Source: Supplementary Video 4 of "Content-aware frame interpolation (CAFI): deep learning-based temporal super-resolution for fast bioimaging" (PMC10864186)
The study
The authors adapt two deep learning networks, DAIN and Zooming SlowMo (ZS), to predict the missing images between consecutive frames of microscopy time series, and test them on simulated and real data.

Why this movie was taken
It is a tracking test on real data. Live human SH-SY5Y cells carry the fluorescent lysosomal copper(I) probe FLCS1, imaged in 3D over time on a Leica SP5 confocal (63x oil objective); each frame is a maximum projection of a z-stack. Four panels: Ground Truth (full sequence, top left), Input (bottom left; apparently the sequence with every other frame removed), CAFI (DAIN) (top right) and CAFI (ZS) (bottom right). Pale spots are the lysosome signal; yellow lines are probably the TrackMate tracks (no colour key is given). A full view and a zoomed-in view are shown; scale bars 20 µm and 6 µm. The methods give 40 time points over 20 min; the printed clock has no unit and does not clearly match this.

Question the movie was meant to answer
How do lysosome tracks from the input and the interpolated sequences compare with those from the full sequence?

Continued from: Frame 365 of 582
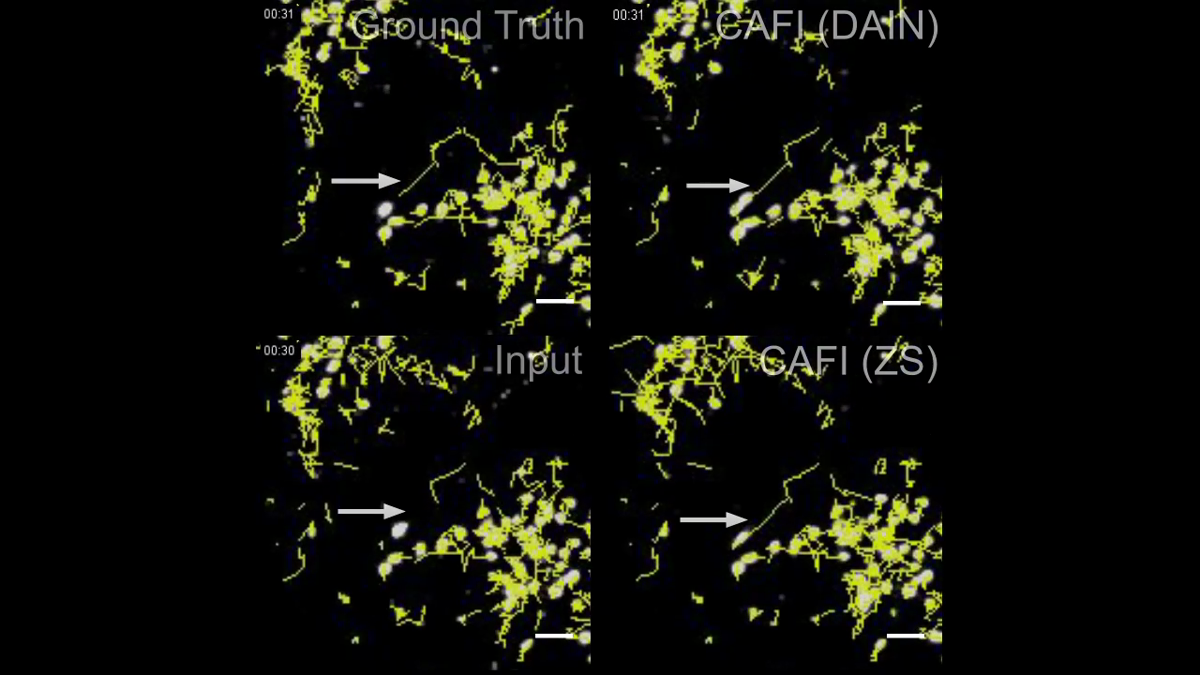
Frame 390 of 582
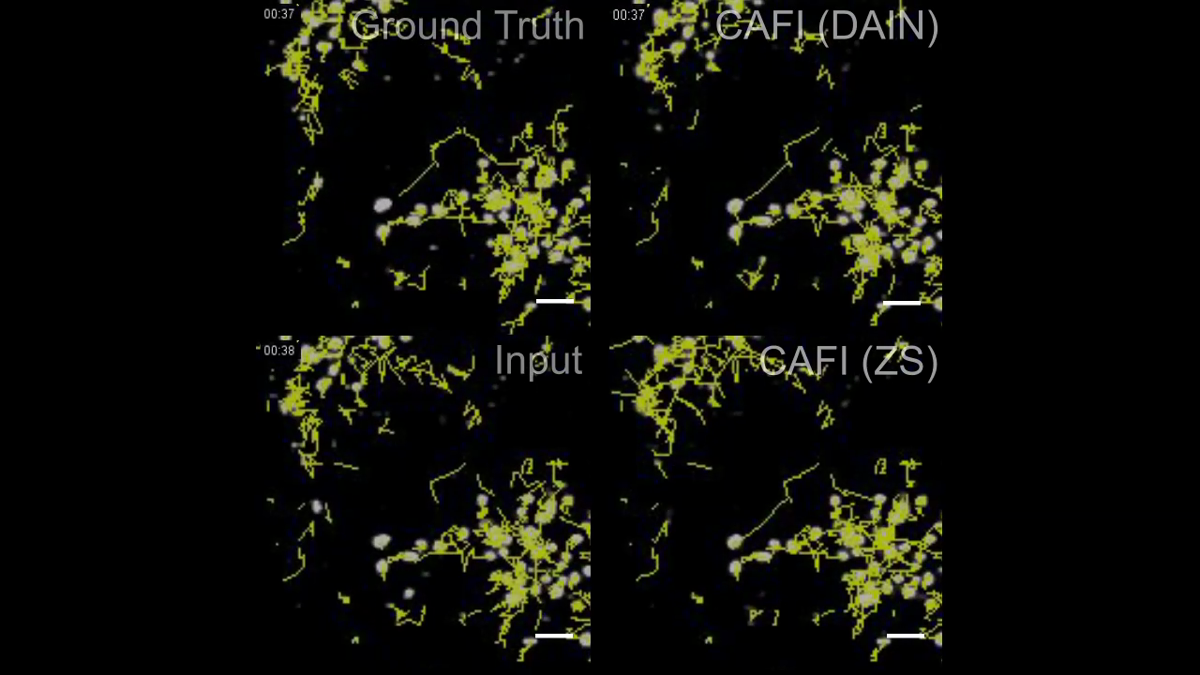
The large lysosome ends its run and parks beside the last lysosome of the neighbouring row, shifting less than about 1 µm from 00:31 to 00:37. The two stay about 4 µm apart, so they have not fused; it is probably tethered or has lost its driving motors. Its resting place matches where ZS ends its path. Ground Truth stops about 3 µm short, at the long step into 00:31, so here the reference track is the one cut short; the DAIN stretch also ends before the resting place.

Traffic runs the other way too: a lysosome near the tip of the row moves 2–3 µm along the row toward the cluster.

The lone left lysosome then makes a late move. Ground Truth catches it partway at 00:37, but Input sees only a jump of about 4 µm between 00:36 and 00:38, and its drawn path does not follow. DAIN and ZS leave it faint there, so fast steps remain hard to predict. The general dimming is another video fade.

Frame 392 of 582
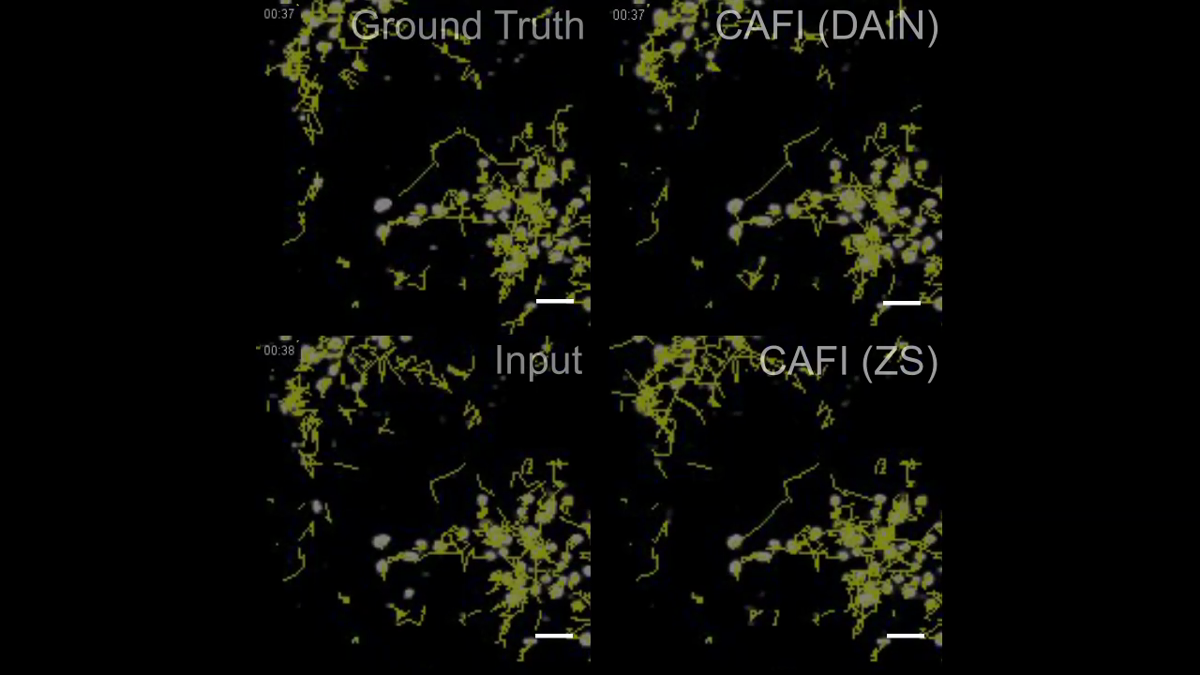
The lysosomes stay where they were: Ground Truth remains at 00:37 and Input at 00:38, and every spot and track dims together as the video fade continues, so FLCS1 reports no fall in lysosomal copper(I) and no bleaching.

The held image shows how DAIN handles the parked large lysosome. Its outward stretch stops a little over 2 µm before the resting place, and a separate short piece then joins the parked lysosome to the track of the neighbouring row. The two lysosomes remain separate bodies, so this piece is probably a mistaken link rather than contact or fusion. ZS stops at the large lysosome and matches its resting place better.

Below the row, Input shows a bright lysosome at 00:38 where Ground Truth at 00:37 has only a faint spot about 4 µm away. It may have moved quickly or risen into the imaged volume, but these two time points cannot decide.

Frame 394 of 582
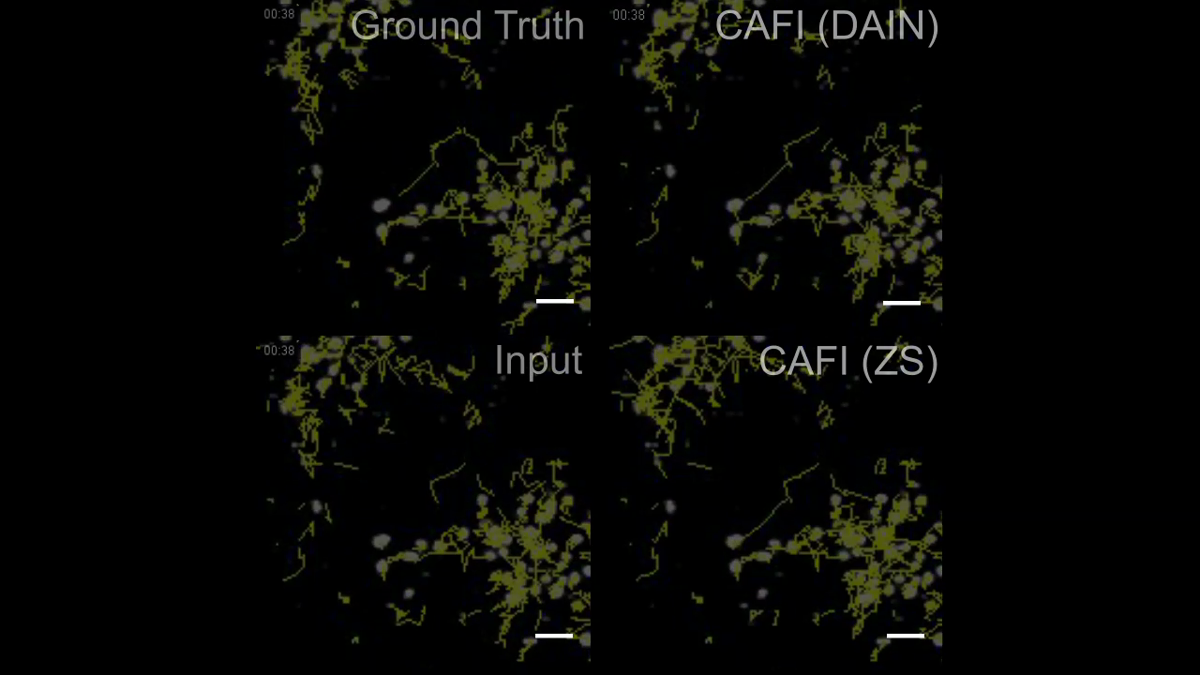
The lone left lysosome completes its late move. As Ground Truth reaches 00:38, it sits as a compact spot about 2 µm further from its starting end, where Input already showed it. The jump of about 4 µm was therefore two steps of roughly 2.5 and 2 µm, or 0.06–0.08 µm/s on average if each lasts 30 s, which fits slow or interrupted motor transport. Only the Ground Truth track seems to follow it this far; the other three stop short, so DAIN and ZS did not rescue this path although they show the lysosome correctly again at this real time point.

The bright lysosome below the row is now confirmed in all panels. A faint spot still seems to lie near its old place, so arrival from another depth looks more likely than a sideways run, though fast movement is not excluded. The large lysosome stays parked and the cluster hardly changes; the dimming is still the video fade.

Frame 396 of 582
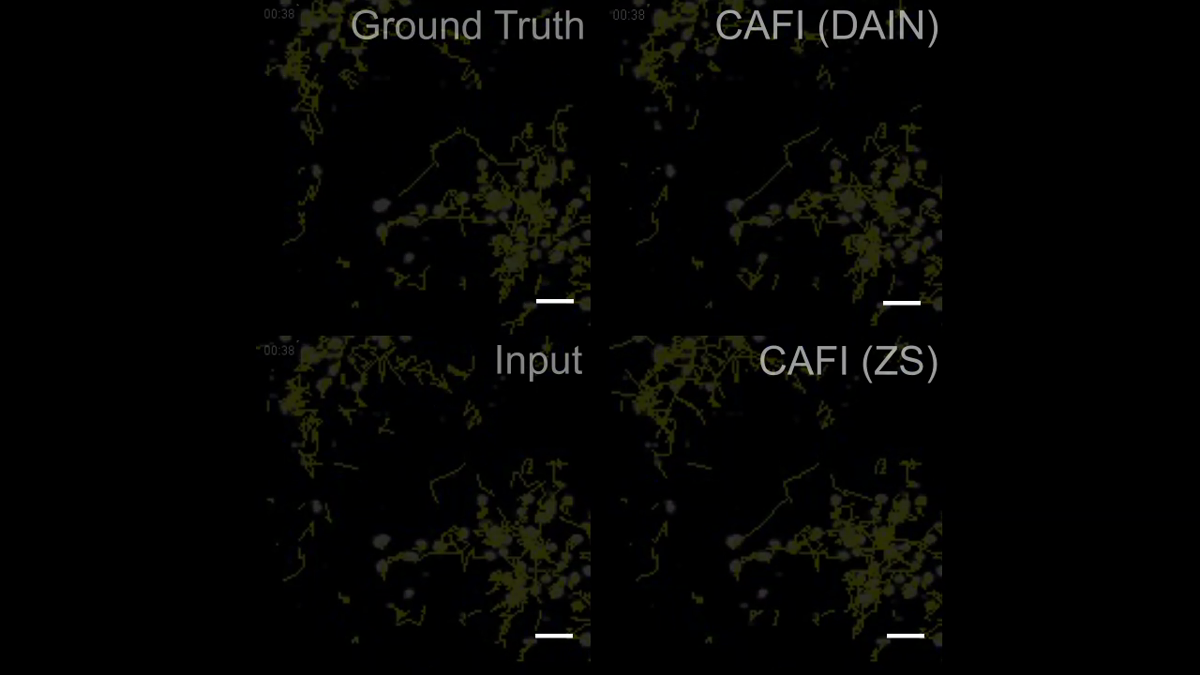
The lysosomes do not move in this interval: all four panels hold at 00:38, and every organelle and track dims together as the video fade continues, so FLCS1 reports no loss of lysosomal copper(I). The large lysosome is still parked beside the row, and the lone left one stays at the end of its last step.

The held tracks do bear on the open question of confinement. In the upper-left cluster, Ground Truth and DAIN draw mostly short, tangled paths, whereas Input and especially ZS draw longer, radiating ones through the same crowd. The same lysosomes cannot have made both sets of moves, so many of the long paths are probably mistaken links between neighbours. The Ground Truth tracks favour local jostling or tethering there, although crowding can cause wrong links in that panel too.

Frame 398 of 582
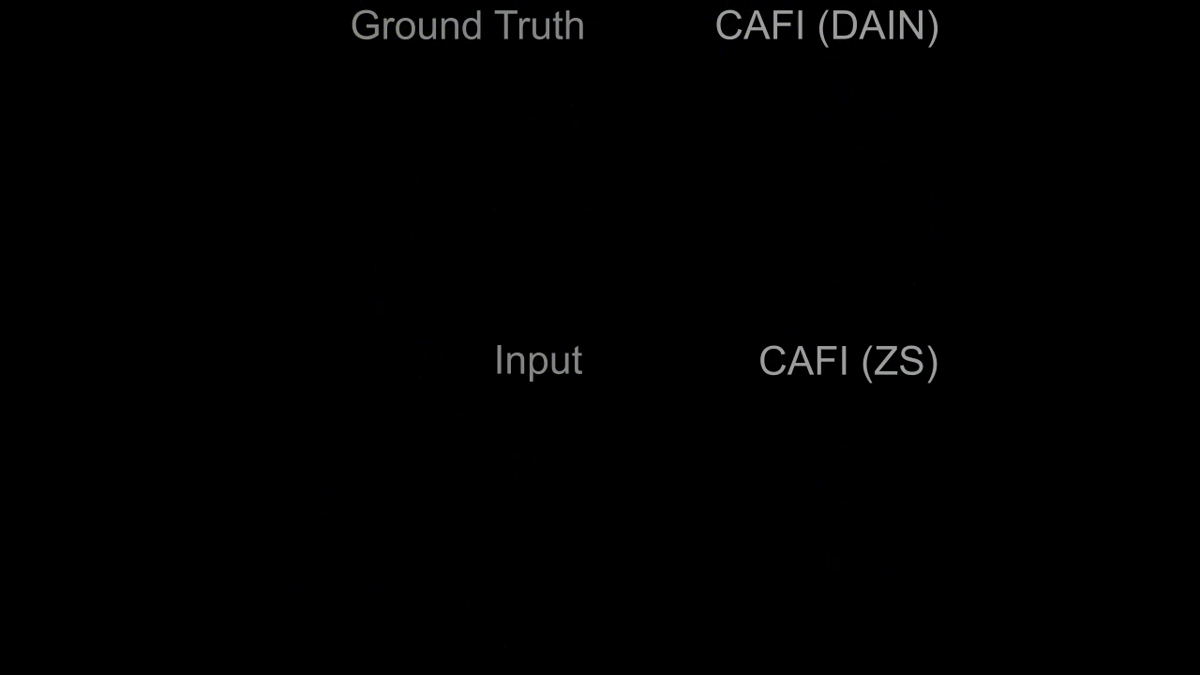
The lysosomes go out of view here without moving: they hold their 00:38 positions while still visible, then vanish together with the tracks, clock and scale bars. This ends the video fade and says nothing about lysosomal copper(I), rupture or probe bleaching.

The last evidence from the closer view therefore remains the state at 00:38. The large lysosome was parked about 4 µm from its neighbour after a stop-and-go outward trip, the lone left one had just made two late steps, and the clusters had kept their places. This mix fits occasional motor-driven runs among mostly tethered or jostling lysosomes, though motors and microtubules were never labelled. Whether the crowded lysosomes are truly confined stays unproven, because the panels disagree most where neighbours are close enough to be mislinked.

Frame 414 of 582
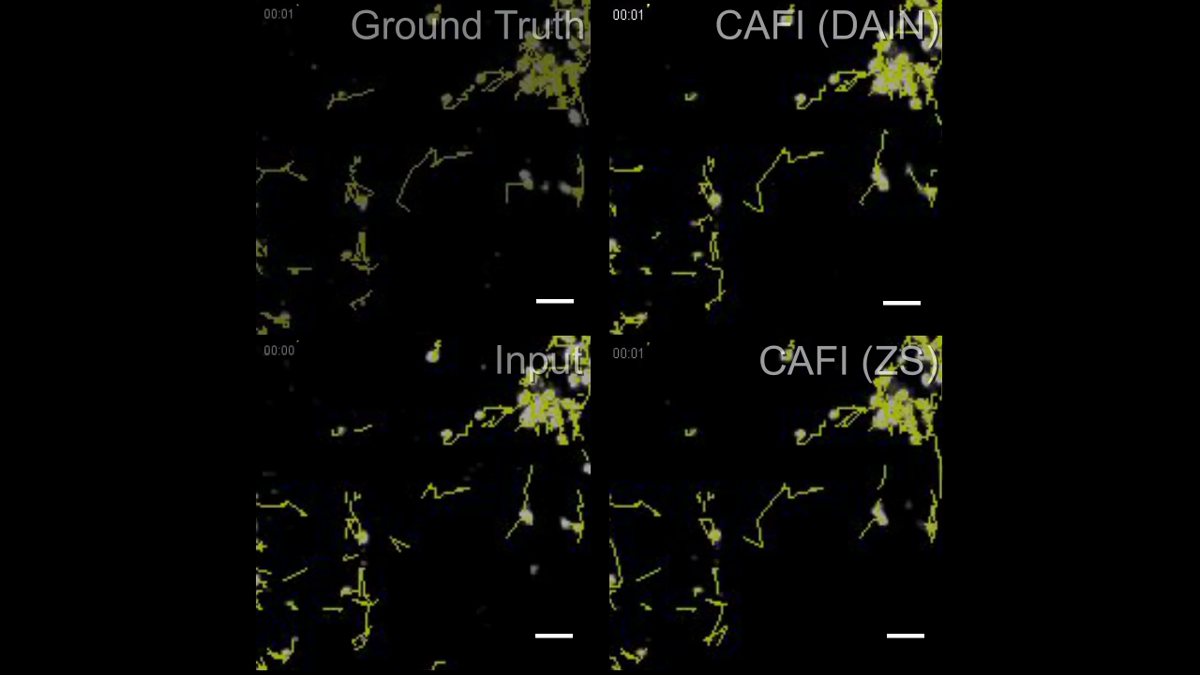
The lysosomes appear in a second close-up that restarts at 00:00. Their brightening is a fade-in, with Ground Truth lagging, so it does not report rising copper(I). Between 00:00 and 00:01 a few peripheral lysosomes already shift while the dense cluster barely changes, again fitting occasional transport among mostly tethered organelles.

In Ground Truth, a lysosome at the margin moves roughly 3 µm toward the cluster, perhaps a dynein-driven run. DAIN and ZS show no clear body there. A small isolated lysosome farther from the cluster vanishes as another spot appears between its upper neighbours, about 7 µm away. That could be one fast run, or two organelles crossing the imaged depth.

The best tracking test is a bent path of about 20 µm in the open central area, still without a clear lysosome on it. Input breaks it in two, while DAIN and ZS rejoin it with a slightly different end. Yet for a small lone lysosome farther out, DAIN and ZS keep only the first short piece of a path that Ground Truth draws whole and Input draws in two pieces, so interpolation does not help every organelle.

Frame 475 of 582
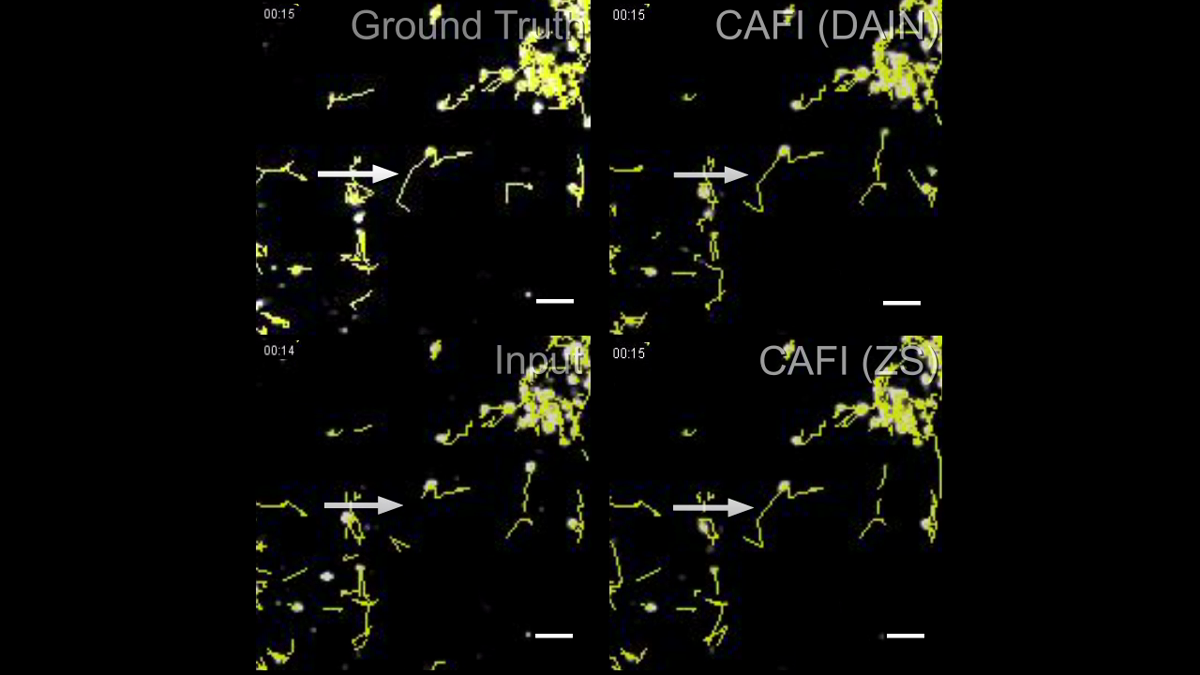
One lysosome makes the fastest move of this view. Two bright bodies sit below the dense cluster until 00:06. At 00:07 Ground Truth shows one bright body alone in the open space roughly 12 µm away, and at 00:08 a stretched body lies 7–8 µm farther on, at the lower end of the bent path. The number of bodies stays the same, so this is probably one lysosome running away from the cluster, at about 0.4 and then 0.25 µm/s if each step lasts 30 s; rising from another depth is not excluded. It then turns up the bent path, covers roughly 8 µm by 00:12 (about 0.07 µm/s) and nearly stops by 00:15 at the sharp bend, which fits a motor run followed by tethering or a microtubule switch.

Input lacks the 00:07 image, and neither network draws the body there, so the fast run is lost. On the path, Input also misses links of 4–5 µm, which DAIN and ZS halve and rejoin.

The other lysosome follows the angled Ground Truth path to 00:08, is probably the body back under the cluster at 00:09, and moves inward, with one step back at 00:13, to the cluster edge by 00:15. DAIN leaves it near its 00:14 place.

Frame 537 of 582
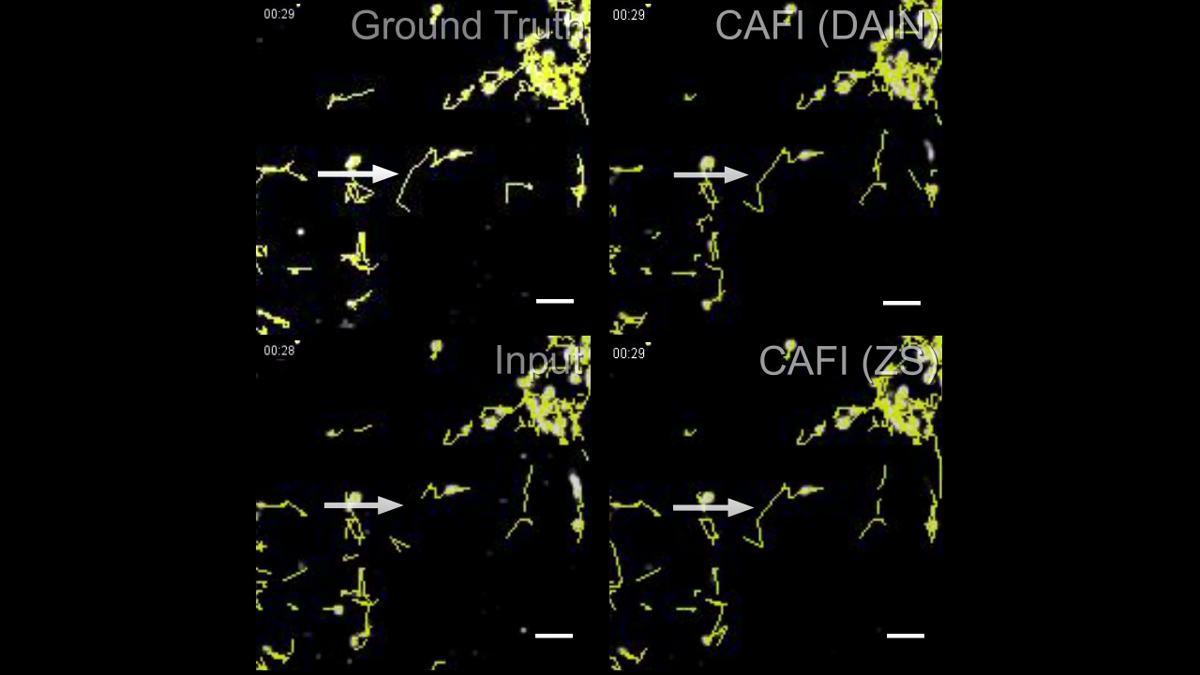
The tracked lysosome works along the bent path by slow stop-and-go transport rather than a second fast run. It stays near the sharp bend until about 00:19, drops round the small kink at 00:20, pauses to 00:25, then moves partway along the last segment by 00:29. It covers only about 4 µm, averaging near 0.01 µm/s at 30 s per point, so tethering or frequent pauses probably dominate. Because these steps are small, even Input follows this half of the path.

Other lysosomes move too. One at the tip of the row below the cluster creeps about 3 µm inward along its track, alike in all panels. Near the arrow's tail, a lysosome jumps nearly 4 µm around 00:19–00:20, and a second follows the same way to lie against it by 00:22; contact is visible, fusion is not.

At the right edge, traffic runs both ways. One lysosome appears to jump about 6 µm away from the cluster between 00:15 and 00:16. At 00:28 another leaves toward the cluster as a strongly stretched body, visible in Ground Truth and Input, and is gone by 00:29. DAIN already draws it at 00:27 and keeps it at 00:29.

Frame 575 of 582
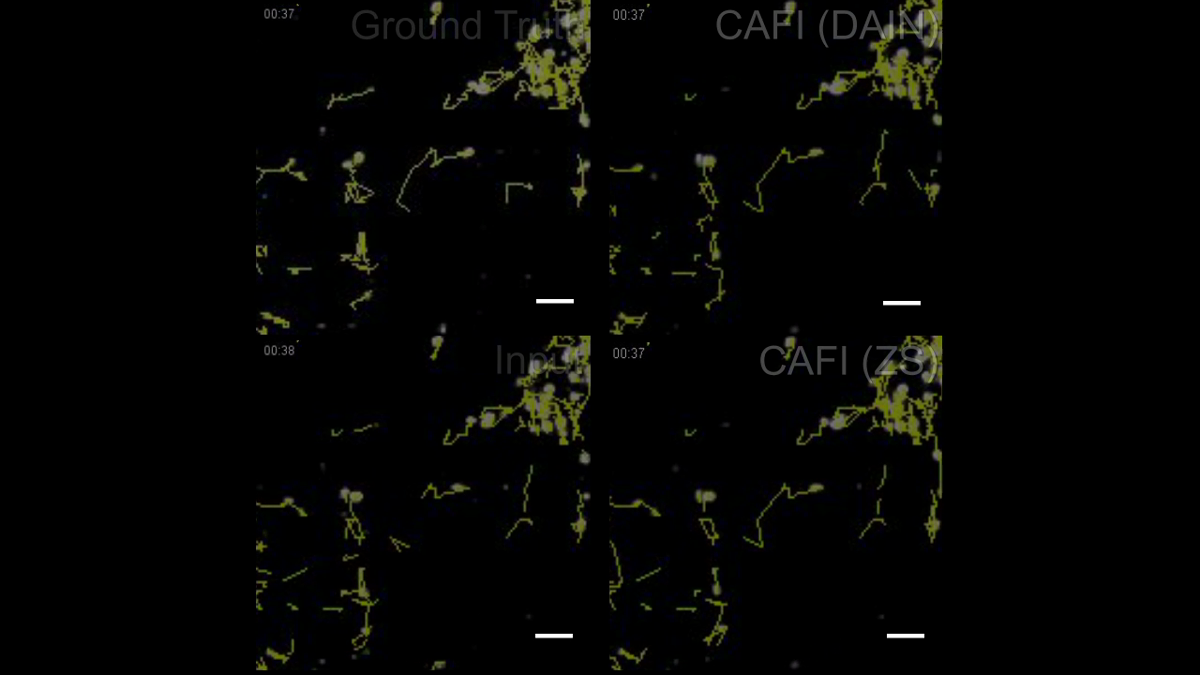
The tracked lysosome waits partway along the last segment of the bent path until about 00:34, even drifting back slightly, then moves 2–3 µm to the path's end by 00:36 and is still there at 00:37. At 30 s per point, that late burst averages about 0.04 µm/s or more, which fits tethering followed by a short motor run.

Others move in bouts too. The lowest left lysosome advances about 3 µm along its Ground Truth track between 00:33 and 00:36. Near the arrow's tail, the second lysosome of the touching pair becomes clearly distinct again from 00:33, so the two had met without lasting fusion. Two lysosomes in the row crowd together around 00:36–00:37 but are apart in Input at 00:38, which argues against fusion.

In the upper left, DAIN and ZS show a lysosome near the far end of the Ground Truth path yet do not link it, so recovering an organelle does not guarantee its track. The dimming is the video fade.

